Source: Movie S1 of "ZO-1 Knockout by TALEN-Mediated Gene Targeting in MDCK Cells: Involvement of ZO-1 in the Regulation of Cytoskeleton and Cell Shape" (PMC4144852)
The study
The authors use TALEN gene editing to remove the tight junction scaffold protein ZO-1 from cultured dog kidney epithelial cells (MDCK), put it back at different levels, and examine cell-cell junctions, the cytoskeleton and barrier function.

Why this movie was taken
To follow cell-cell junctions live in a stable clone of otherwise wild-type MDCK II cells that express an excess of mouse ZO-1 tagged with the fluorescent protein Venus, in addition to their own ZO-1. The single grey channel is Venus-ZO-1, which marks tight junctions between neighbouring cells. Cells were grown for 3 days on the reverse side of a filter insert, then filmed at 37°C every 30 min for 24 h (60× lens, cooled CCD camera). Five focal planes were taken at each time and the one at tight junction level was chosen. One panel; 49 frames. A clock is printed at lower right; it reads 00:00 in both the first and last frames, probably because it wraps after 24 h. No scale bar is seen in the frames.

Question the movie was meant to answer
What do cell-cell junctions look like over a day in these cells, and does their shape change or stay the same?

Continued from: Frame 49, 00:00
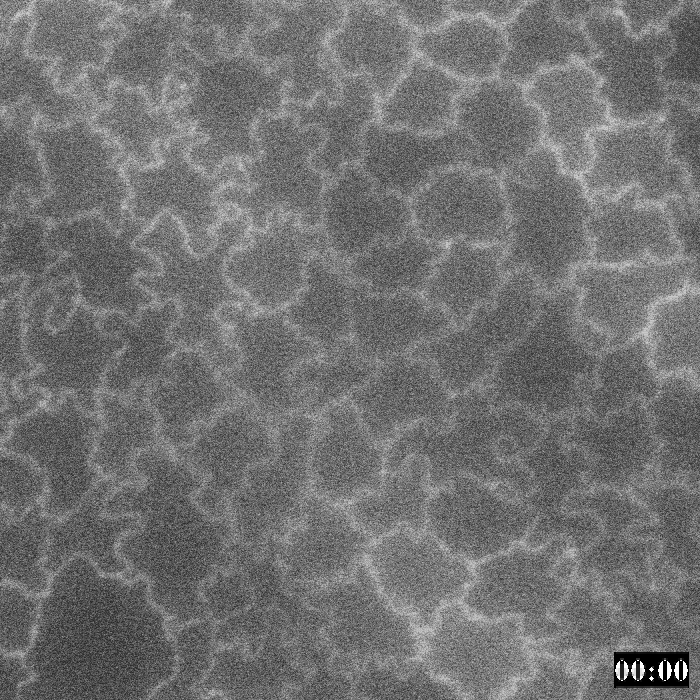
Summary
MDCK cells form a sheet sealed by a continuous tight junction belt, marked here by Venus-ZO-1. Each border's shape probably reflects a local balance between actomyosin tension along it and slack membrane or uneven sideways actin pulling, though neither force nor actin was imaged. At the start, smooth borders coexist with scalloped and looped ones. Small facing apical surfaces open by 01:30, probably daughters of earlier divisions. Cells then divide at about 04:00, 06:30, 15:00, 18:30 and 20:30 to 21:00, with two more likely around 07:30. Each time, the belt is rebuilt around the daughters and neighbours are often drawn toward the new contact. Another cell, probably extruded, collapses to a bright spot by 09:00; nearby borders straighten, fold again by 10:00, and the spot is gone by 11:30. Folding also changes without any clear division, as from 11:30 to 14:30. Individual folds come and go, but the sheet as a whole becomes more folded: the typical border is about 4% longer than its straight span at first, 11% at 11:30 and 15% at the end, while the belt remains largely continuous.

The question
The movie answers clearly that junction shape changes: the borders are a shifting mixture of smooth, scalloped and curled outlines, drifting toward more folding. The upper left changes most: it is gently arched at 00:00, lobed by 10:30 and intricate at 24 h. Reversal is shown at upper right, where one cell is scalloped at 14:30, smooth from 15:00 to 17:30, indented at 20:30 and a wedge by 23:30. Tortuosity as a feature persists at lower right, but its form keeps moving. Focus drift hides fine ripples and causes brief apparent smoothing, but blur would flatten borders, so it cannot explain the overall rise. In other work on wild-type MDCK cells, added ZO-1 made tight junctions more tortuous and blocking myosin straightened them (PMC10202830). Without control cells, this movie cannot attribute either the folding or its increase to excess ZO-1 rather than sheet ageing or crowding, nor measure leakiness.

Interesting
1. A curled border at lower right seems to last through most of the day, outliving a nearby division. It may hold stable excess membrane or an anchored actin structure. Confidence is moderate, since identity across blurred frames is uncertain. Filming actin and membrane in full focal stacks, then cutting the border by laser, would separate slack from pulling.

2. Neighbours recover differently after division: one rounded up within about 30 minutes near 08:00, while others stayed wedged or elongated for about two hours after 15:00 and 18:30. Daughters' lasting contacts or crowding may fix the deformation. The difference is clear, its cause a guess. Myosin imaging and junction recoil measurements in many divisions would test it.

3. The probable extrusion leaves a Venus-ZO-1 spot for about two hours while neighbours refold. Sealing tension may end before junction material is cleared. Confidence in extrusion is fairly high, in the mechanism low. Side-view imaging with caspase, myosin and tracer-leak reporters would test both.

